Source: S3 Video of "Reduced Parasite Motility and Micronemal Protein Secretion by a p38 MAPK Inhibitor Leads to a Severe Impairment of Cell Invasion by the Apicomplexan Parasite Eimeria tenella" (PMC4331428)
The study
The authors test how inhibitors of MAP kinase pathways, in particular the p38 MAPK inhibitor SB203580, act on host epithelial cells and on E. tenella sporozoites, the invasive stage, which move by gliding.

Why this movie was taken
It is the solvent control for the pre-treatment (wash-out) condition. Purified sporozoites, with no host cells, were kept 1 h in PBS with DMSO at room temperature, then diluted into culture medium with 5% serum and incubated 1 h at 37°C in a 24-well plate before filming. A matching movie uses SB203580 instead of DMSO. Single panel, many sporozoites in one field. The view looks like transmitted light (imaging mode not stated); the strain carries YFP, but no fluorescent readout is described for this assay, so colours should not be read as markers. Recorded over 30 s, 137 frames; no printed clock or scale bar.

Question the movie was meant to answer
Do sporozoites move after DMSO pre-treatment and dilution, what fraction of them, and in what way?

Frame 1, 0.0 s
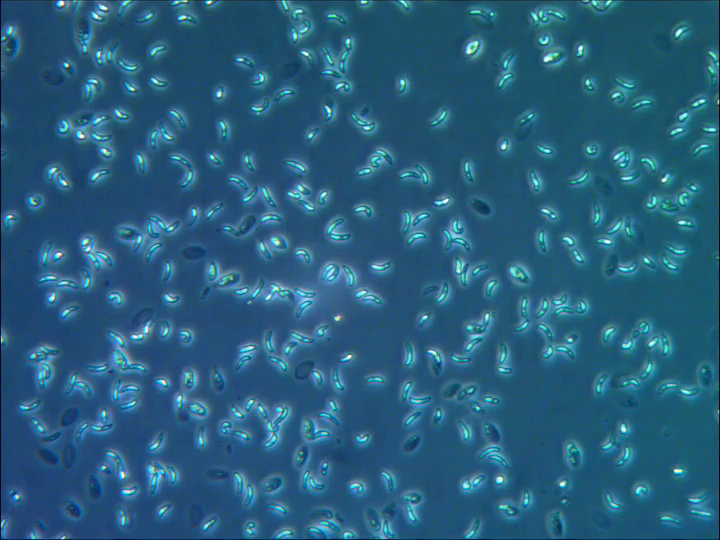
The system is a crowd of free Eimeria tenella sporozoites, the crescent-shaped invasive stage, resting on plastic without host cells. Each sporozoite is polarised, with an apical complex at its front. In apicomplexans generally, apical micronemes secrete adhesins that grip the substrate, and an actin-myosin motor anchored to the inner membrane complex under the plasma membrane pulls them rearward, so the cell glides forward without cilia or crawling deformation. Subpellicular microtubules help hold the curved shape. The same machinery drives host-cell entry, so gliding tests the parasite's own competence. This control asks whether it survives DMSO exposure, dilution and warming in serum-containing medium, the baseline for judging any lasting effect of SB203580.

Most sporozoites look intact: slender, with sharp edges and bright inclusions that are probably refractile bodies, the storage organelles typical of Eimeria sporozoites. Many are gently arched, but others are tightly hooked or shortened, which could mean active flexing, a tilted view or poor condition. The dark ovals are probably emptied sporocyst shells, while a few bright, granular ovals still have contents, so excystation was not complete. Near the centre two crescents lie face to face in an oval outline, like the two sporozoites of one sporocyst, but no wall is visible around them. A still frame cannot show who is motile; displacement or changing curvature in later frames must decide that.

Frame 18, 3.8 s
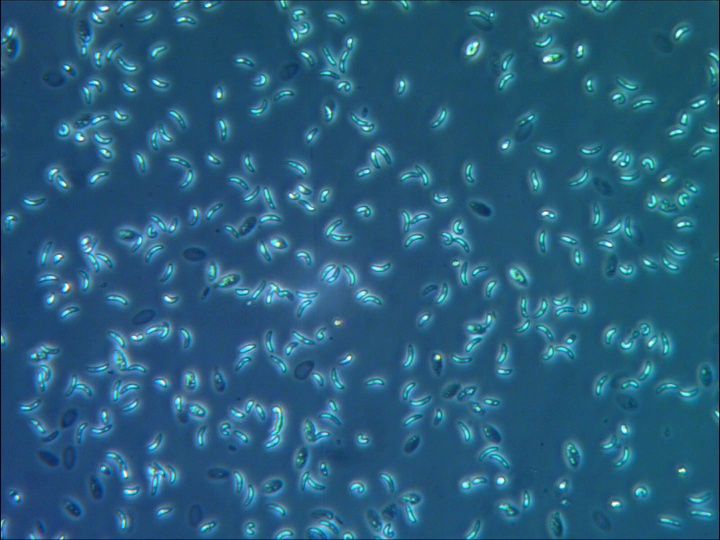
A minority of sporozoites are actively flexing or tilting, while most hold both place and shape over these four seconds. Toward the left edge, a tightly hooked sporozoite springs open into a shallow crescent in under half a second, just after 2 s, and then stays open. Three more hooked cells, well apart from one another, snap open between 2.9 and 3.5 s, one of them near the centre and one near an empty shell. Others do the opposite: in the lower right an extended cell curls and turns compact and bright, and right of centre two crescents shrink to bright points, probably tipping up on one end. Close neighbours stay still, so drift or flow is an unlikely cause, though some apparent bending could be a cell rolling into a different view. At least some of the hooked forms are therefore live, flexing cells rather than damaged ones.

The shape changes mostly happen with little net travel. Probably the actin-myosin motor bends cells that grip the substrate at too few points to glide, and the elastic microtubule cage helps reopen them. A few cells do shift locally: one swings into contact with its neighbour, and others regroup into a chain. The many still cells may be between bouts, so this interval cannot fix the motile fraction.

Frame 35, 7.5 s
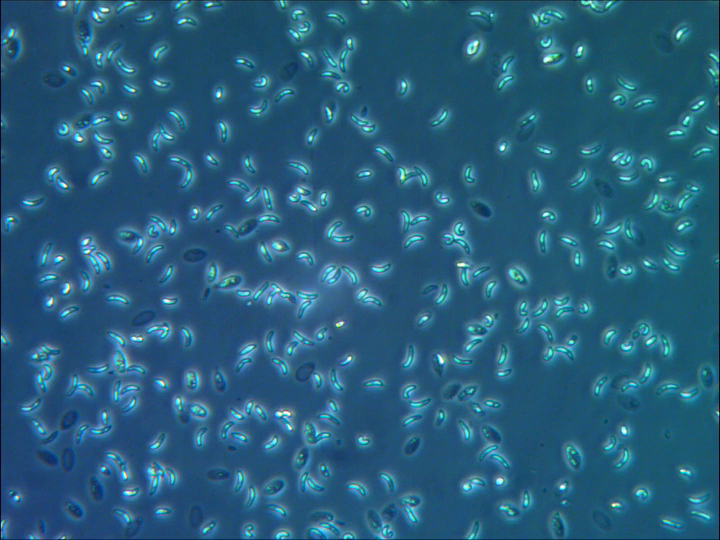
At least one sporozoite now glides. Near the centre, a cell that had uncurled at about 3 s leaves its neighbour, turns lengthwise to its path and covers roughly one and a half body lengths in about three seconds, stopping against a touching pair. Its slender, darker tip leads and its large bright inclusion trails, which fits apex-first gliding, since the larger refractile body of E. tenella sporozoites is the posterior one (PMC10081493). Cells around it stay put, as expected if adhesins carried rearward by the actin-myosin motor hold the substrate. This adds true travel to the flexing seen earlier. At contact it turns and looks shorter and brighter, probably tilting up or rolling.

Other cells pivot instead. In the lower field left of centre, clustered sporozoites lying alongside one another splay into a V at about 5 s, and by 7.5 s some have become short and bright while still touching. Right of centre one changes from a bright point to a bar across its neighbour, probably tipping down while anchored at one end. Several hooked cells open and others curl. Most sporozoites remain still, so DMSO has not abolished motility, but moving cells are a minority in this interval.

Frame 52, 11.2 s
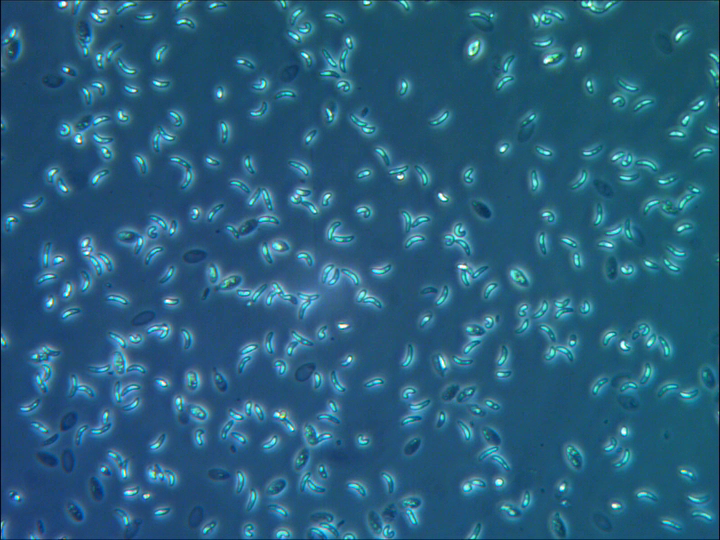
A second sporozoite glides in this interval, though flexing and tilting remain commoner. In the lower left, a cell pulls out of a cluster at about 8 s and slides along its own axis for about four-fifths of a body length in roughly one second. It then shortens and brightens by 9.3 s, probably tipping up on one end, since a refractile body seen along the cell's axis would look compact and bright. It stops beside another crescent without clear contact, so a glide can probably end without a collision.

Where the first glider met the touching pair, the struck cell parts from its partner and swings round to lie crosswise by about 8.6 s, with the glider compact and bright beside it. Either the glider pushed it or contact set off its own motor. The pair then stays nearly in place, so gliding here is brief and intermittent.

A hooked sporozoite right of centre opens into a crescent in under half a second, holds that shape for about two seconds, then becomes short and bright almost in place. Opening and tilting are thus separate steps of one bout. Elsewhere some cells curl and stay hooked while others open. Most sporozoites remain still, suggesting that uneven adhesion or intermittent motor activity, rather than loss of contractility, limits travel in the active minority.

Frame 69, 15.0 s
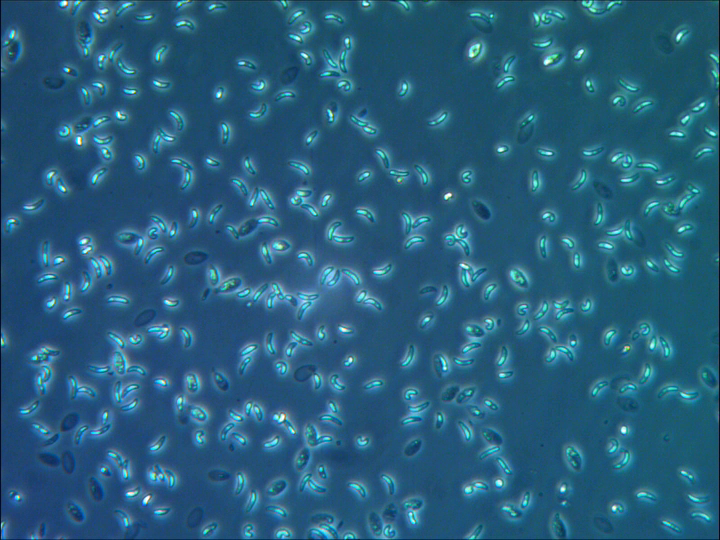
Sporozoites keep bending and tilting in place, and none makes a clear multi-body-length glide in this interval. Near the centre, a tightly hooked cell is an open crescent by the end. Left of centre, another stays curled for more than two seconds before opening, while a crescent beside an empty shell in the lower field curls late. Because nearby cells do opposite things at different times, a shared push from the fluid is unlikely. Probably each parasite's motor turns on and off on its own internal signals, perhaps calcium pulses, as in other apicomplexans.

Several bright, compact cells change brightness or outline with only slight displacement, consistent with rolling or tilting about a small contact. In the lower right, two overlapping cells shift toward an end-to-end arrangement, a short displacement that may be pivoting or a brief slide. Most neighbours hold position and shape. Halfway through the recording, the DMSO-treated population is therefore still active, but flexing is far commoner than productive gliding.

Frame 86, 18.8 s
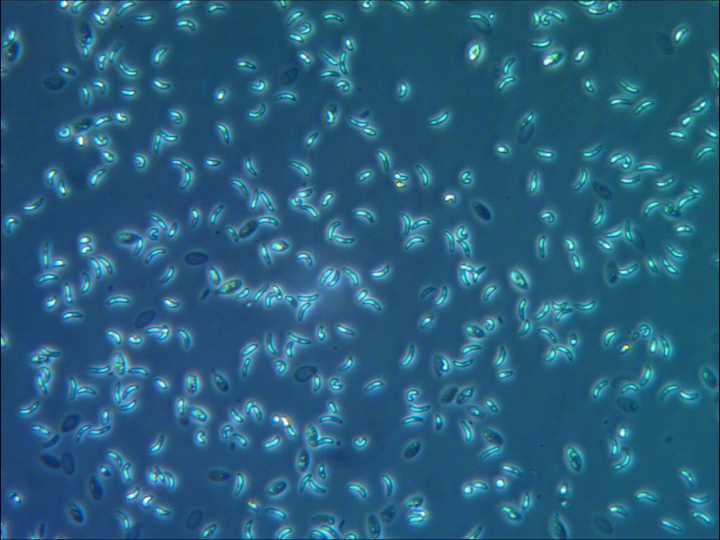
A third sporozoite now glides, against a background of flexing and tilting. At the lower edge, beside an empty shell, a tightly hooked cell springs open at about 15.6 s and almost at once slides lengthwise, darker tip first, covering about one body length in a second and a half. Its tip meets another sporozoite near 17 s. The struck cell swings aside, the two end up side by side, and both look shorter by 18.8 s. The first glider had also uncurled just before it moved, so releasing the bend may let a cell lie along the substrate and gain enough grip to travel.

Other cells change in place. Just below centre, a compact, bright sporozoite becomes an extended crescent within about half a second, near 16.5 s, while one just below it curls tighter, so neighbours still behave independently. Right of centre, two cells of one cluster unhook and stay extended. The sudden opening fits elastic recoil of the microtubule cage once motor tension drops, but a cell tipping flat would look similar. In the lower right, one member of an end-to-end pair swings to a new angle with little travel. In the lower field a cell shrinks to a bright point, and left of centre a crescent curls slowly. Where the first glider stopped, the crosswise cell also draws into a short, bright form. About twenty of roughly 300 sporozoites visibly change, a minimum estimate of the active fraction.

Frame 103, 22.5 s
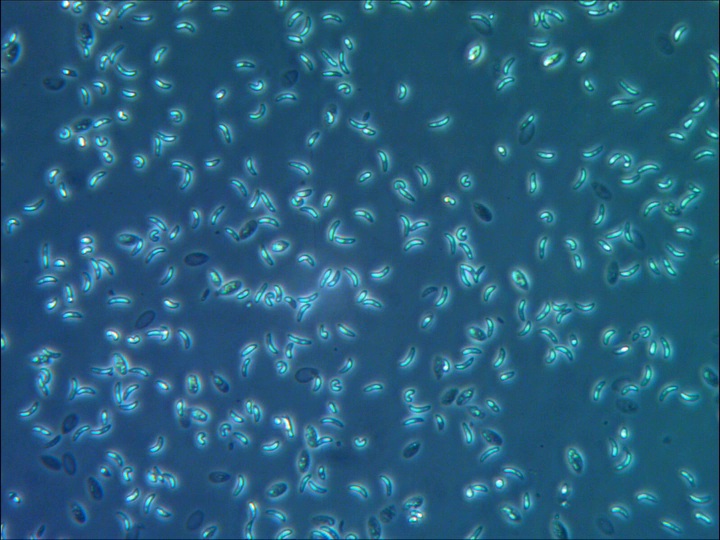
The sporozoites are mainly tipping down, opening or curling, almost without travel. The clearest case is the compact, bright pair where the first glider stopped, just above the centre. From about 19.6 s the lower cell, probably that glider itself, lengthens over about two seconds into a straight, dark-tipped body, while its partner bends into a hook around its rear end. A tilted cell laying itself flat would explain both the fading brightness and the gain in length, since its refractile body would no longer be viewed end-on. Flat contact gives surface adhesins more substrate to grip, so this could be a step toward gliding, but the pair has hardly moved off.

At the lower edge, a bright point similarly becomes a long cell, end to end with its neighbour, only near the end of the interval. A hooked cell beside a shell opens in under half a second near 20.8 s. By contrast, a crescent in the left field and another left of centre curl gradually over several seconds, as if motor tension builds slowly and is released at once. Most sporozoites stay still, so brief, local motor activity remains the best explanation, with DMSO-treated cells still active after 22 s.

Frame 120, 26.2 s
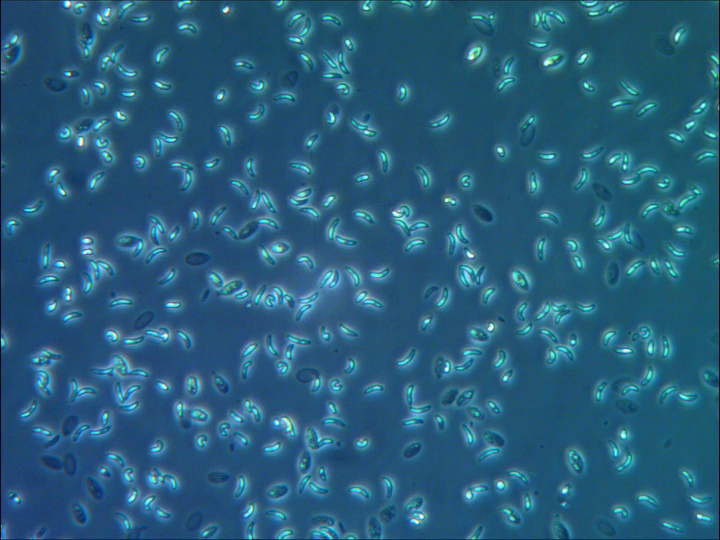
The joined pair near the centre now travels as one unit. The extended cell slides about one body length toward a touching pair, mostly between 23 and 25 s, with its dark tip leading, and the hooked partner around its rear is carried along, leaving their old site empty. The lead cell probably supplies the force, hauling a second parasite as cargo. Touching a neighbour therefore does not by itself prevent gliding. After the tip meets the next pair at about 24.5 s, the lead cell swings round and by 26.2 s is short and bright, much as the first glider was at its own contact, while its partner stays hooked.

At the right, a crescent beside an empty shell straightens near 25.2 s and starts to slide away from it, moving about a third of a body length by the end. Right of centre, one sporozoite shrinks to a bright point by about 24 s, probably tipping up, while the hooked cell touching it opens only in the last second. Two other hooked cells open right of centre and in the left field, about two seconds apart, and a crescent beside an oval becomes compact and bright. These staggered, opposite changes again favour independent motor bouts. Most sporozoites stay still: DMSO-treated cells can glide, but few do, and briefly.

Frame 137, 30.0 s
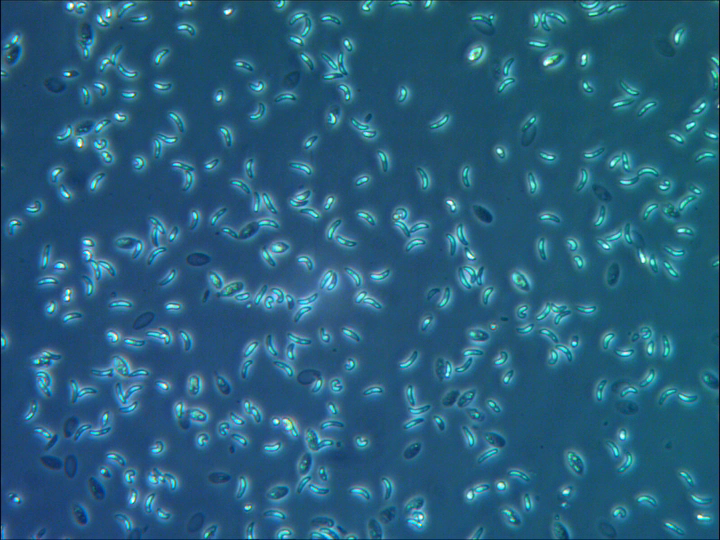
One more short glide finishes as the recording ends, amid pivoting and flexing. At the right, the slender cell that had begun to leave an empty shell slides a further half body length in about one second, darker tip first, until the tip touches a neighbour near 27 s. It then becomes short, bright and crosswise by 27.6 s, turns, and finally lies extended roughly perpendicular to its original axis beside that neighbour. It probably lifted at the contact and laid itself down around one attached end, so motor force produced travel first and rotation afterwards, as in the earlier gliders that brightened and turned when they stopped.

A tightly hooked cell right of centre holds its curl until about 28.5 s, then opens within about half a second. Other hooked cells open in the left, upper and lower fields, while a crescent right of centre curls slowly, so cells still act independently.

Over 30 s, this control therefore shows retained motility: a minority bend, tilt or pivot at any moment, very few glide, and most stay still. A longer recording might catch resting cells in later bouts, and only the matching SB203580 movie can show an inhibitor effect.

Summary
Gliding sporozoites depend on an actin-myosin motor beneath the plasma membrane, on surface adhesins that transmit its force to the substrate, and on a microtubule cage that maintains the crescent shape (known from other apicomplexans). Here the DMSO-treated population stayed active from 0 to 30 s, but mostly without travelling. From the first seconds, individual sporozoites curled, opened, tilted and pivoted while close neighbours held still or did the opposite. Hooked cells often held their curl for seconds, then opened within about half a second, as near 16.5 and 28.6 s.

Five short glides stand out: near the centre between 4 and 7 s (about one and a half body lengths), in the lower left between 8 and 9 s, at the lower edge between 15.9 and 17.4 s, near the centre again between 23 and 25 s, and at the right between 25 and 27 s (each about one body length or slightly less). The fourth was probably made by the first glider, now carrying a hooked neighbour around its rear. In the clearest views the thin, dark tip led and the large bright inclusion trailed, as expected for apex-first gliding. The whole field, shells included, also drifts by about a quarter of a body length over 30 s, so small displacements shared by neighbours are drift.

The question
Partly answered. Sporozoites do move after DMSO and dilution. The main mode is flexing, tilting or pivoting in place; gliding is rare and brief, with five bouts by about four of roughly 300 cells, at about 0.4 to 0.9 body lengths per second.

The active fraction depends on the time window. About twenty cells changed visibly from 15.0 to 18.8 s, about 7%. Different cells act at different times, and over the full 30 s roughly a third look clearly changed in shape or orientation, an approximate figure that includes slow turns and some disturbance by neighbours. This movie alone says nothing about SB203580.

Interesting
1. Several flat cells curled gradually over several seconds, whereas thirteen hooked cells followed closely all opened within about half a second. Motor tension may build the bend and the microtubule cage recoil on release. The timing is fairly clear, the mechanism speculative. Faster imaging with cytochalasin D or a microtubule-disrupting drug, plus a calcium reporter, would test it. Two gliders moved off soon after such an opening, so uncurling may prepare a cell to glide.

2. All five glides were followed by shortening and brightening, and four ended at contact with other sporozoites. Contact may break adhesion to the plastic, but one cell stopped without clear contact and another glided while joined to a neighbour, so contact is neither necessary for stopping nor enough to prevent gliding. Stopping rates could be compared at low and high density.

3. Some cells shrink to bright points, or lengthen from them, almost in place, suggesting that they stand on one end and lie down again. Toxoplasma parasites also stand upright on their posterior end when they twirl (PMC11631758), but which pole holds here is a guess. Side-view or 3D imaging with an apical marker would identify it, and coating the plastic with adhesive ligands would show whether firmer attachment converts tilting into gliding.

